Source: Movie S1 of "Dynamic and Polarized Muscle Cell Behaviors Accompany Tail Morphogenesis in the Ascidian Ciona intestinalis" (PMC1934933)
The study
The authors put fluorescent reporter plasmids into one-cell, dechorionated Ciona embryos by electroporation and film living embryos by confocal microscopy, to describe how the larval tail muscle forms in normal embryos and in embryos where muscle development is disturbed.

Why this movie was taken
It is the first overview of the muscle lineage in an otherwise wild-type embryo. The embryo carries sna>Venus: the promoter of the Ciona snail gene drives the yellow fluorescent protein Venus in muscle cells and their precursors (shown green). Venus spreads through the cytoplasm, so it marks the tissue and not single cell outlines. Single panel; the grey background is probably transmitted light (not stated). The matching figure covers gastrula to late tailbud stages, with anterior to the left; the exact stages in this file are not stated. The paper gives z-stacks every 30 to 300 s for its movies in general; the interval and scale here are not given, and no clock or scale bar is visible in the frames supplied.

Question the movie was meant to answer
How do the position and shape of the muscle tissue change, if at all, as the embryo develops?

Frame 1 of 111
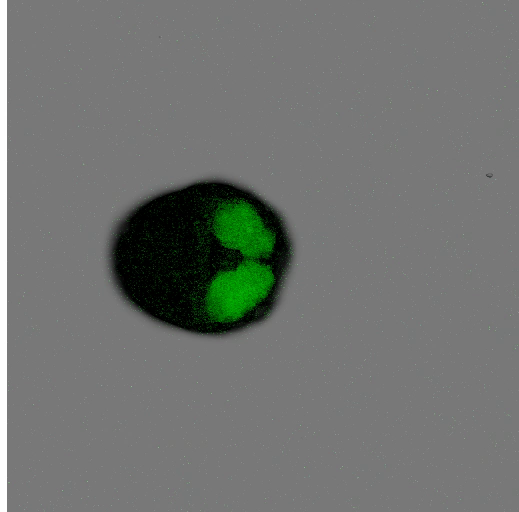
The muscle precursors of this *Ciona* embryo are already specified and sit as two compact blocks, one on each side of the posterior midline, in a body that has not yet formed a tail. Venus from the snail promoter fills both blocks. They diverge anteriorly and nearly meet at the posterior end, making a horseshoe around unlabelled midline tissue, which probably includes endoderm or notochord precursors. The rounded outline suggests a late gastrula or early neurula.

From other work, most tail muscle descends from posterior vegetal blastomeres that inherit the maternal determinant Macho-1, which acts through Tbx6 genes to switch on snail and muscle genes. Snail also represses the notochord gene Brachyury in muscle, helping keep the two fates apart. The larva ends up with only about 18 muscle cells per side, flanking the notochord, and their contractions bend the tail for swimming.

Both sides express Venus at similar strength, so plasmid reached both halves of the lineage and left and right can be compared. The movie can show whether these blocks lengthen, narrow or shift as a tail forms. Because Venus is cytoplasmic, it reports tissue shape, so cell rearrangement, cell shape change and division will be hard to tell apart.

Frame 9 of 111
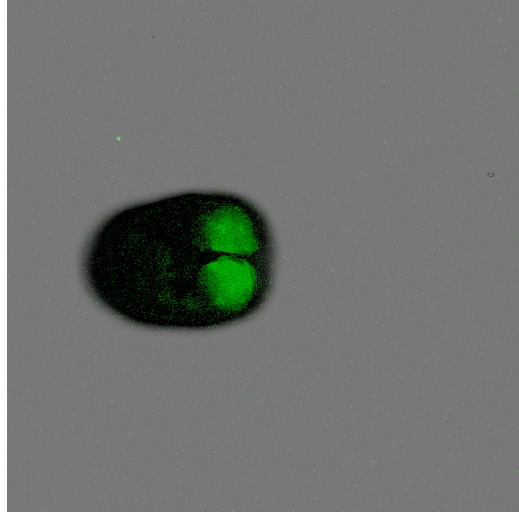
The two muscle blocks are drawing together at the midline while the embryo narrows slightly and lengthens a little, as expected for a neurula. Their anterior ends, splayed apart at the start, have swung inward, so the horseshoe has become two rounded, side-by-side blocks with only a thin unlabelled slit between them. The wedge of midline tissue was squeezed progressively from the posterior end forward.

The blocks have not lengthened: in this view they are narrower overall and slightly shorter. Their cells have therefore probably moved or stacked in depth, perhaps as the sides of the body fold up with the neural plate, though a slight roll of the embryo could contribute. Midline convergence therefore precedes any visible muscle extension. In other work, neural folding and notochord intercalation both narrow the ascidian body at this stage, so the muscle may be carried passively.

Faint signal ahead of the blocks may be weak snail activity in mesenchyme or neural cells, or background.

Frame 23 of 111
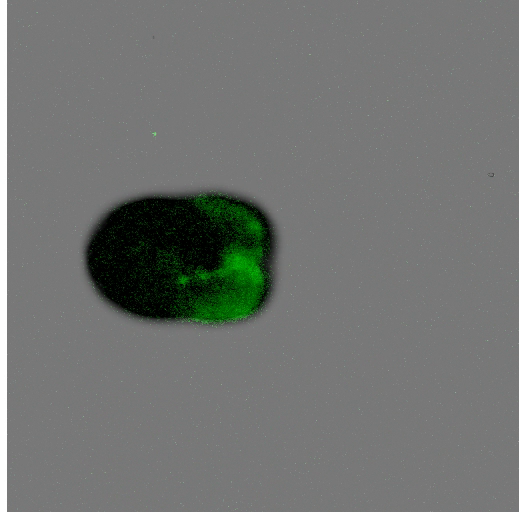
The muscle blocks lose their compact, rounded form, and the tissue begins to spread along the flanks, probably as the neurula approaches the initial tailbud stage. The slit between the blocks persists at first while one block narrows. Then, fairly abruptly late in the interval, the labelled domains appear joined at the posterior midline, one block thins to a faint flank band, and the other broadens anteriorly. The body narrows slightly and a shallow waist appears, but overall length barely changes, so muscle redistribution precedes marked tail elongation.

The sheets may be wrapping around the axial tissues as their cells rearrange. The left-right inequality and sudden change, however, also fit a roll or focal shift, and apparent joining could be overlap in depth rather than fusion.

The faint anterior signal has condensed into a beaded line near the midline, making background alone unlikely. Snail is also expressed at the neural plate border in other work, so these may be dorsal neural cells gathering as the tube closes.

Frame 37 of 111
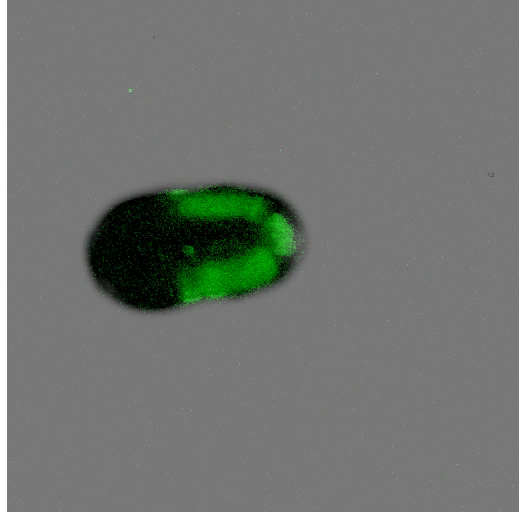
The embryo is now extending its tail, and the muscle is lengthening with it as two nearly parallel flank bands. Change is slight at first, then quickens in the second half: the posterior body tapers and lengthens, while each band becomes longer and straighter and the broader one thins. The bands' anterior ends lie at about the same level, probably marking the trunk-tail boundary. Between them, the unlabelled core becomes a long strip, probably mainly notochord. In other ascidian work, notochord intercalation drives much of this extension, so muscle may be partly stretched along; rearrangement and cell elongation remain unresolved.

The bright posterior midline patch separates from the broader band and becomes a cap at the tail tip. It may be secondary-lineage muscle, or other snail-expressing cells. It lies where the two labelled domains joined earlier, so that bright junction was at least partly this group. The movie cannot tell whether the group came from the touching medial ends of both blocks or was a separate one coming into view.

The weak flank has brightened, through Venus accumulation or a roll into focus. The anterior beads dwindle to one midline spot, leaving their neural identity unproven.

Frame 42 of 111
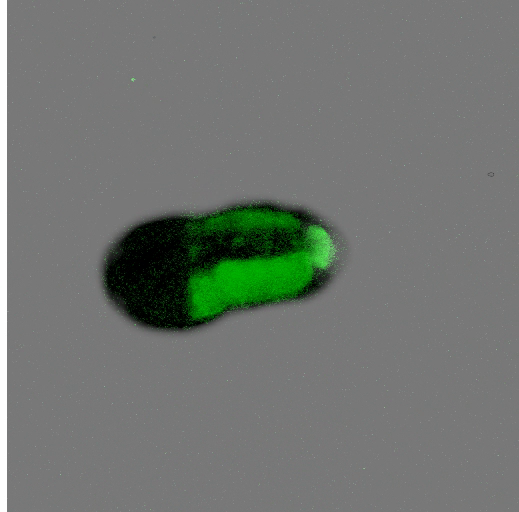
The embryo is dividing its body into trunk and tail, and the muscle lengthens within the tail. The trunk ahead of the bands gets no longer, while the region behind their anterior ends grows by roughly a fifth, mostly in the second half of the interval. A waist deepens on both flanks near that anterior limit, supporting it as the trunk-tail boundary. The stage is probably early tailbud.

The brighter band is longer and smoother, with an anterior end that steps outward at the waist, perhaps where muscle cells are still aligning with the tail. Its gain in width and signal mirrors thinning and dimming of the opposite band, so a roll explains the inequality better than one-sided growth or expression. Elongation is more secure, since both bands lengthen.

The tail-tip cap keeps its size and rides outward with the tip. Faint spots reappear along the core, so the midline cells had not simply lost Venus; nerve cord cells are one possibility.

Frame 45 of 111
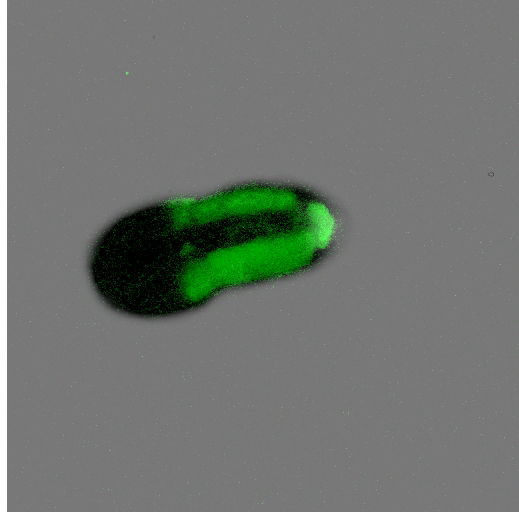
The early tailbud embryo keeps extending its tail, and the two muscle bands now look more alike, each running from the waist almost to the tail-tip cap. The fainter band gains signal steadily and extends anteriorly to a dim segment that steps outward at the waist, while the opposite band narrows and its blunt anterior end becomes a slanted taper. This reversal of the earlier imbalance supports a roll of the body. Much of the fainter band's apparent lengthening is therefore probably exposure of existing muscle; the body's modest gain in length, about 8 per cent, is better evidence of real growth.

Both bands now flare at the trunk-tail junction, so the outward step belongs to the muscle on both sides, perhaps where its most anterior cells meet the wider trunk. The recovering band looks blocky, which may reflect individual cells with unequal Venus or depth.

The scattered core spots fade, but one near the trunk-tail boundary persists, so it is probably a distinct labelled cell or small group of unknown identity.

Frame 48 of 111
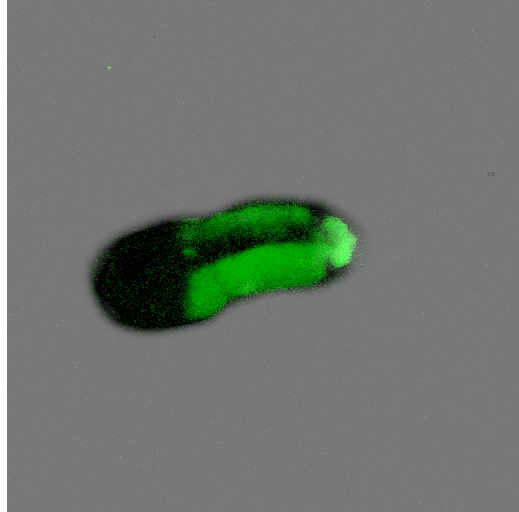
The tail keeps extending and is starting to bend at the waist. The embryo lengthens by somewhat under a tenth, nearly all of it behind the trunk-tail boundary, while the trunk hardly changes. The brighter muscle band now curves along the concave flank and the dimmer one along the convex flank. Active contraction is unlikely, because the bend builds gradually. In other work *Ciona* tailbuds flex ventrally, so this may be that flexion seen obliquely, although unequal extension of the two flanks is also possible.

The embryo has also probably rolled back a little. The brighter band broadens as its partner thins and dims, and the lone labelled spot, still beside the trunk-tail boundary, now lies closer to the dimmer band. The broadening is therefore weak evidence for muscle growth. The brighter band's anterior end has become a blunt, rounded block with a shallow notch behind it, perhaps one or a few large muscle cells.

The tail-tip cap rides outward and looks lumpier, suggesting that it contains several cells.

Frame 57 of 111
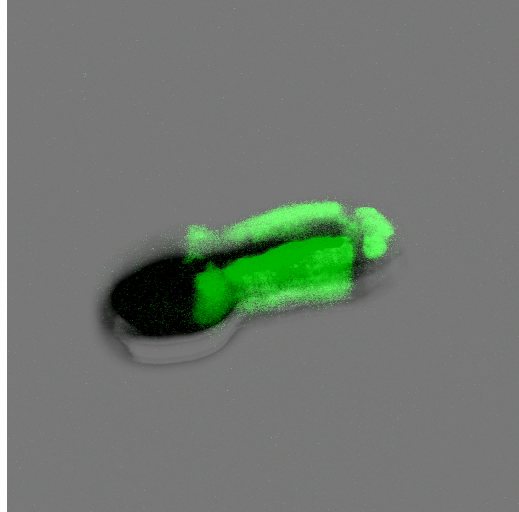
The tail extends steadily, and the muscle bands lengthen while becoming divided along their length. Before an abrupt change at the end, the embryo gains roughly a tenth in length, nearly all of it in the tail. On both sides a constriction gradually sets off an anterior block from the longer posterior band. This symmetry makes a roll an unlikely sole cause, and suggests distinct groups of cells at the trunk-tail junction. They may be the most anterior tail muscle cells, although snail-expressing mesenchyme is another possibility.

The tail-tip cap pulls clear of the bands and becomes clearly lobed, strengthening the case for several cells. The lone spot near the junction does not disappear: it stretches into a dim spur beside the smaller anterior block, so it probably belongs with those cells.

The muscle's sudden broadening in the last frame is a double image. The body outline is doubled and the brighter band gains a displaced copy on its outer side, while a fixed background speck drops out, so the sample or field shifted while the stack was being collected. It is therefore no evidence for expression or growth. Venus looks paler wherever the transmitted background is bright, so the cap's earlier brightness may likewise not mean stronger expression.

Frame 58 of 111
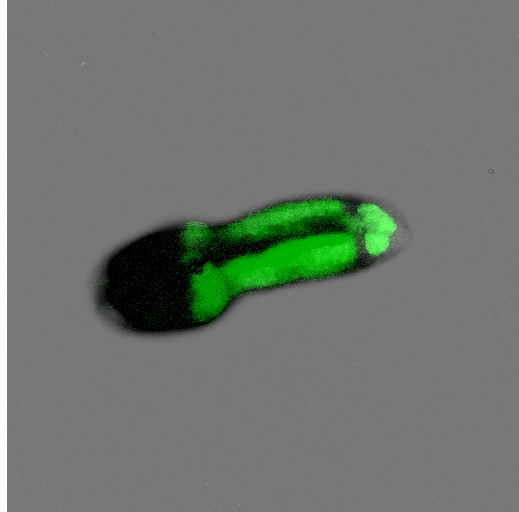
The muscle does not measurably change over this single interval: both bands, their anterior blocks and the lobed tail-tip cap keep nearly the same lengths and spacing. The extra breadth and paleness of the last frame vanish and the outline is single again, as expected if the sample or field moved briefly during one stack. The muscle had not broadened, and its expression had not jumped.

With the outline restored, the bands and cap lie inside the body, and unlabelled tissue extends past the cap at the tail tip. This covering is probably epidermis, so the labelled cap is internal.

The paired anterior blocks sit on the trunk side of the waist, the larger one within the trunk's posterior bulge. In companion embryos from the same study with membrane or nuclear labels, snail-driven signal at this place marks a pocket of many small cells, quite unlike the few large cells of the tail bands. Trunk mesenchyme is therefore more likely here than my earlier suggestion of anterior tail muscle, although this cytoplasmic Venus cannot show the cells themselves and can outlast promoter activity.

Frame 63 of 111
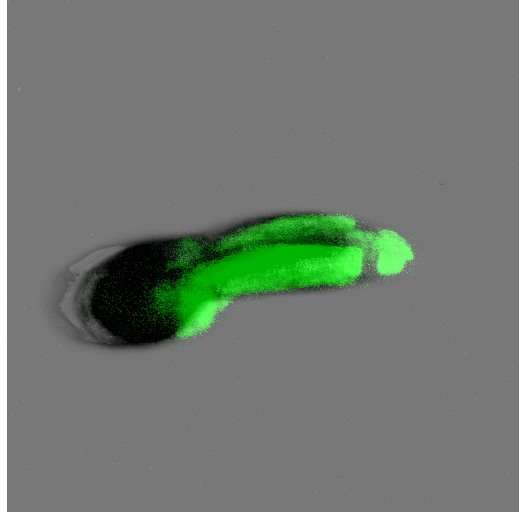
The tail extends smoothly, and an abrupt jump in the last frame adds nothing to the muscle's behaviour. During the smooth phase both muscle bands lengthen slightly while the trunk stays the same length, and the tail-tip cap advances a little faster than the band ends. The cleft in the cap fills in, so its cells are probably packing together, although a small roll could hide it.

In the last frame the bands seem to close up, the tail seems to bend more sharply, and the brighter band appears continuous with labelled tissue reaching into the trunk. The trunk's front edge is drawn several times, and a fixed speck in the background has jumped as well, so the field was shifted while this stack was collected. The apparent joining, the deeper trunk signal and the bright concave edge are therefore best read as displaced copies of the same tissue. They are not evidence for cell rearrangement, a muscle twitch or mesenchyme position, and the added body length is not secure growth.

Faint signal bridges the thinner band and cap through the smooth phase too, hinting that the cap may continue the muscle lineage.

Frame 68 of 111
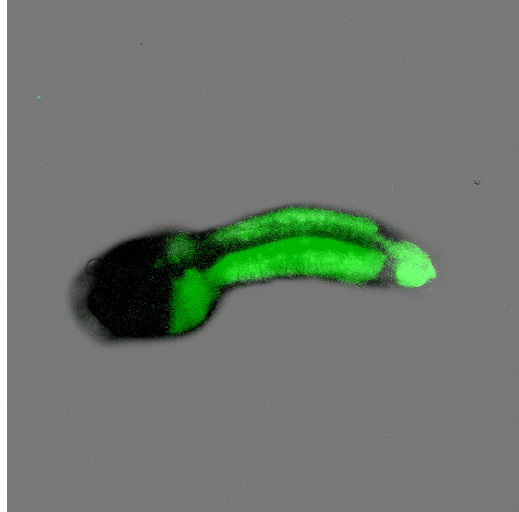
The tail keeps extending, and its bend spreads from the waist into a smooth arc along the muscle. After an immediate recovery from the last frame's jolt, both bands lengthen gradually, the brighter one by roughly a tenth, while the trunk hardly changes. The tail tip curls steadily toward the concave side without springing back, which argues against a muscle twitch. The curve probably reflects unequal extension or shape change of axial tissues, with the muscle elongating alongside, though cell lengthening and rearrangement remain unresolved.

The larger anterior block again meets the brighter band only through a narrow neck, and the smaller block stays separate. Their broad joining was therefore transient, caused by movement or overlap; the block's straight anterior edge may be set by the dark trunk silhouette.

The tail-tip cap becomes compact and extends a shoulder to the end of the thinner band. This makes muscle continuity more plausible, possibly through secondary-lineage cells, but overlap in depth could produce the same contact.

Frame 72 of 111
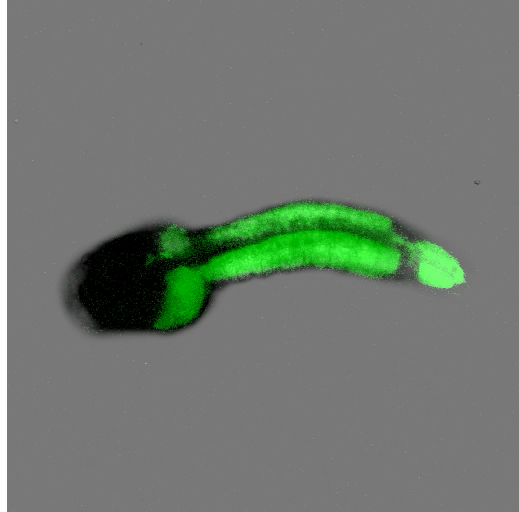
The tail extends steadily, its tip pushing outward in every frame while the trunk keeps its length. The embryo gains about a tenth overall, and both muscle bands lengthen by roughly that much or slightly more, with little visible narrowing. If muscle volume stays about constant, the tissue may be thinning in depth, although a slight roll or flattening into view could contribute. In other work, the primary tail muscle cells have stopped dividing by tailbud stages, so cell elongation or rearrangement is more likely than proliferation; cytoplasmic Venus cannot say which.

The tail-tip cap moves slightly ahead of the bands and elongates along the tail into a tapered shape. Its shoulder is drawn into a thin, faint strand that still reaches the thinner band. This persistent link keeps muscle continuity plausible, but overlap remains possible.

The tail holds its curve without twitching. The larger trunk block keeps its size while its anterior edge tilts with the dark silhouette, supporting my suspicion that this edge is not a true tissue border.

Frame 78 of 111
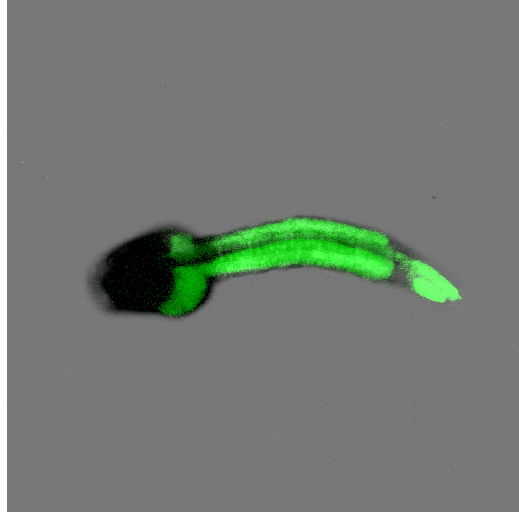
The tail keeps extending steadily, and its muscle bands now narrow as they lengthen. The embryo looks smaller only because magnification drops in two steps, to about four-fifths overall, as fixed debris closing toward the field centre shows. Corrected for this, the trunk keeps its length while the tail gains roughly a quarter, and each muscle band lengthens by nearly a fifth and loses perhaps a tenth or more of its width. Longer, thinner bands suggest convergent reshaping of a roughly constant tissue volume, by cell elongation, rearrangement or both, though a slight roll could add to the narrowing.

The tail-tip cap stretches by about as much as the tail and becomes slimmer, so its cells are taking part in the extension rather than just riding outward. Its thin strand still reaches toward the thinner band.

The trunk blocks barely change in corrected size, which separates their behaviour from that of tail muscle and fits mesenchyme. However, dim Venus now links the smaller block toward its band, so continuity or overlap there remains possible.

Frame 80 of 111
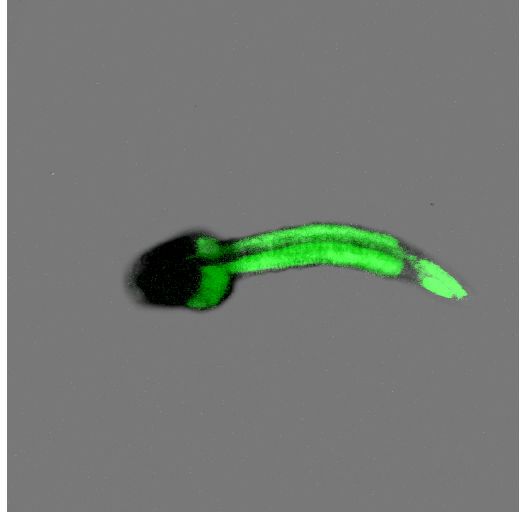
The tail continues its steady extension. The embryo again looks smaller only because magnification drops by about an eighth at the end of the interval, with a small sideways shift of the field. Corrected for this, tail and muscle bands lengthen by roughly a twentieth, in similar steps before and after the drop, while trunk length holds. The paired bands narrow at most slightly, too little to prove that convergence continues. Lengthening on both flanks without bending or springing back still favours cell elongation or rearrangement over contraction; cytoplasmic Venus cannot separate the two.

The tail-tip cap also becomes a little longer once corrected, and its faint strand still reaches the thinner band, so it remains part of the extending tail and possibly continuous with its muscle.

The trunk blocks keep their corrected size, consistent with mesenchyme. The dim streak running forward from beside the smaller block is the same spur that grew out of the lone junction spot, now lying deeper along the trunk. Its persistence makes it a real group of labelled trunk cells, though of unknown type.

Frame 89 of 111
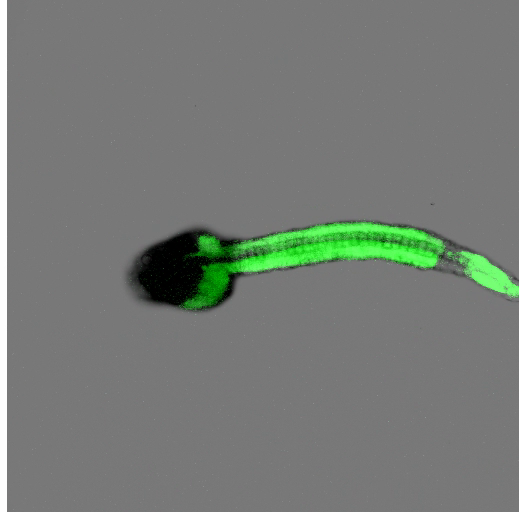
The tail extends strongly, and the muscle converges as it lengthens. At unchanged magnification and trunk size, both bands lengthen by roughly a fifth, while the labelled tail narrows by about a tenth at its middle. This makes convergent reshaping of roughly constant muscle volume more secure than before. Cell elongation, rearrangement or both could produce it, since Venus does not outline single cells.

The tail curls slightly more at first, then its arc opens as it lengthens. The change is gradual, probably growth of the axial tissues rather than contraction.

The cap slims and draws away from the bands, leaving a weakly labelled stretch crossed by a beaded strand. A lengthwise seam divides the cap, suggesting paired left and right cell groups. Its tip leaves the field at the end, so its final length is unknown.

Between the bands, the core becomes regularly beaded, probably a single file of notochord cells, though sharper focus may simply reveal it. A thin margin beyond the cap may be epidermis or early tunic. The forward streak beside the smaller trunk block stays in place as the tail lengthens, consistent with labelled trunk cells, perhaps mesenchyme.

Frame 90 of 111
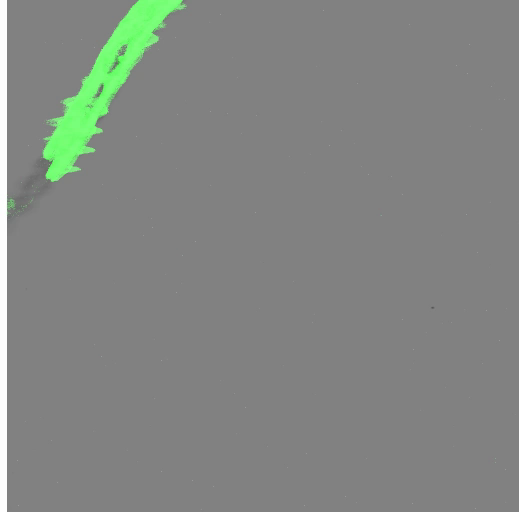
The tail muscle has probably become contractile, and the tail now appears to beat faster than the microscope can scan it. Near one end of the labelled tail, evenly spaced teeth jut from both flanks, those on one side falling between those on the other. This pattern fits a tail flicking alternately left and right while an image is built up. In other *Ciona* work, spontaneous tail flicks are one-sided in tailbuds and become left-right alternating in the swimming larva, driven by one pair of motor neurons [PMC9880257]; the trigger is not visible here.

The onset itself was probably not recorded. The embryo has turned and moved mostly out of the field, and at the same step the background brightens slightly, Venus becomes almost uniformly saturated and the background speck changes place. Imaging was therefore probably stopped and set up again, and the time missing between these two frames is unknown. The tail has moved much farther than the speck, so the embryo itself also moved, by swimming or handling. The toothed end is probably posterior, because a weakly labelled gap follows it, with faint Venus beyond that may be the cap.

Motion and saturation fill in the bands, so their brighter look is not evidence of growth or expression. The earlier slow bending still looks morphogenetic.

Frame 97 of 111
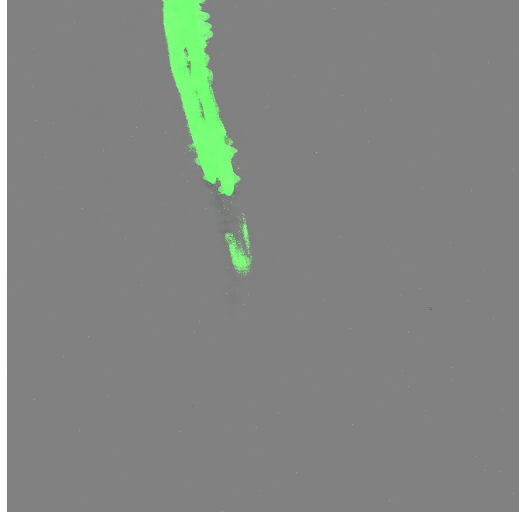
The tail muscle is now contracting repeatedly, which strengthens the case for a working contractile system. Every frame of this interval carries teeth somewhere along the bands. In some they crowd the posterior end, while in others the posterior bands are nearly smooth and large teeth stand only farther forward. Because the image is built up row by row, this probably means that each bout is brief and falls at a different moment of the scan. The bands beneath keep their form, so the tail springs back after each flick. Some teeth alternate between flanks, while others lie mainly on one, suggesting both left-right beating and one-sided flicks. In other work on *Ciona*, one-sided flicks come first and alternating movement marks the swimming larva [PMC9880257].

The tail also swings steadily toward its opposite side while background debris stays fixed, so the embryo itself is turning, probably pushed round by its beats.

As it turns, the forked cap comes fully into view beyond the gap, confirming that the toothed end is posterior. It looks thinly and patchily labelled, perhaps because it lies partly outside the imaged depth. Muscle growth cannot be judged with the trunk out of view, but the gap shows no clear lengthening.

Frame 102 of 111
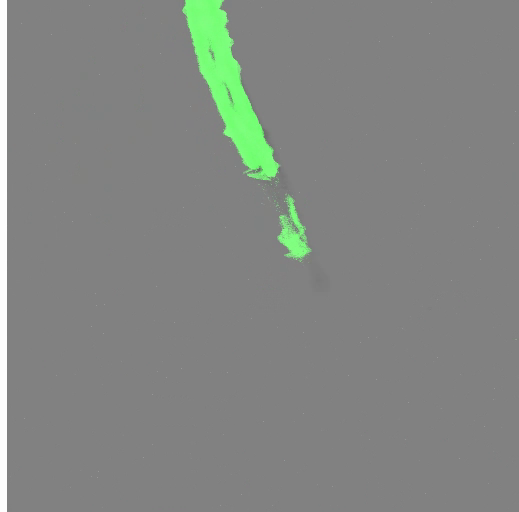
The tail muscle keeps contracting in short bouts, and the embryo continues to turn slowly while fixed background debris stays put. Teeth appear on both flanks, then mainly on one, return on both and become sparse. This again suggests a mix of left-right beats and one-sided flicks, with the tail springing back toward the same gentle curve each time. The shift of the resting position is probably the net push left by unequal beats.

The movement reaches the tail tip. Late in the interval, the cap is thrown sideways, out of line with its own dark silhouette, and acquires a jagged outline. The tip may simply be whipped by muscle ahead of it, so this does not show that the cap itself contracts.

The slit between the bands closes and reopens as they broaden and narrow, so this is motion or roll, not reshaping. Neither the weakly labelled gap nor the cap lengthens clearly, and unlabelled tissue, perhaps epidermis or tunic fin, still extends beyond the cap.

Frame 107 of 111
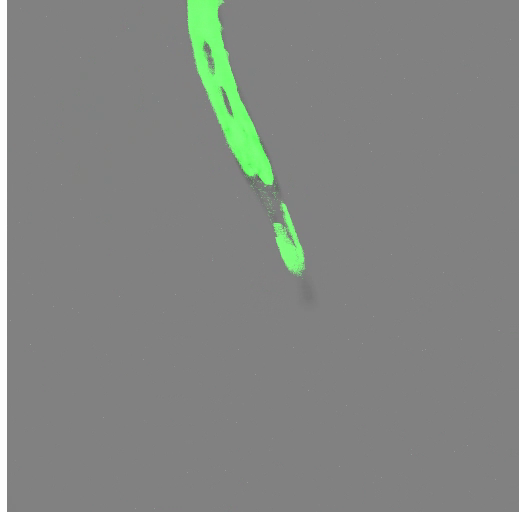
The tail muscle is relaxing into longer quiet spells, so the resting tail now shows clearly. The teeth on the bands shrink, return briefly as a hook at their posterior end and a few notches farther forward, then almost vanish. The slit between the bands widens in the quiet frames and narrows in the more jagged ones, so motion smear explains much of its closing. At rest, the bands end as two rounded, slightly staggered tips.

The thrown tail-tip cap realigns at once, is smooth a frame later and stays so while the bands still twitch ahead of it, which fits passive whipping. It keeps its fork, with one long thin arm and one short broad arm, supporting paired cell groups.

The gap persists on both sides without clear lengthening. In other work, the few secondary muscle cells near the tail tip come from A-line and b-line founder cells, behind the main B-line muscle [PMC8688927]. The gap may therefore be A-line muscle with weak snail-promoter activity and the cap b-line muscle. A companion embryo of the same study also has an almost unlabelled stretch between its muscle band and a labelled tip group, which makes chance mosaic plasmid inheritance a less likely explanation, though not an excluded one.

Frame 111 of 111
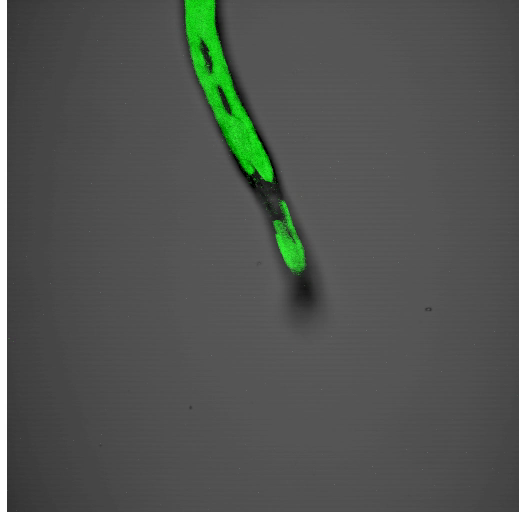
The tail muscle is now essentially at rest. The small notches left on the bands fade within a frame or two, the slit between the bands stays open apart from a brief ripple, and the tail holds the same gentle curve. The bands, gap and cap keep their lengths, so no growth is detectable here. The quiet could be a pause between bouts or fatigue, and the movie ends too soon to tell.

The drop in Venus in the last frame comes with darker transmitted light, so it reflects changed imaging or display, not lost reporter. With less saturation, the cap is about four-fifths as bright as the bands, close to their ratio before the embryo turned, so its cells have kept their Venus. The gap stays almost unlabelled, yet the body is continuous through it. That fits intervening cells with little Venus, possibly A-line muscle or cells without plasmid, and not a break in the tail.

Overall, two compact muscle blocks have become long, narrow bands that probably contract. Whether cell elongation or rearrangement did this remains open from this movie alone.

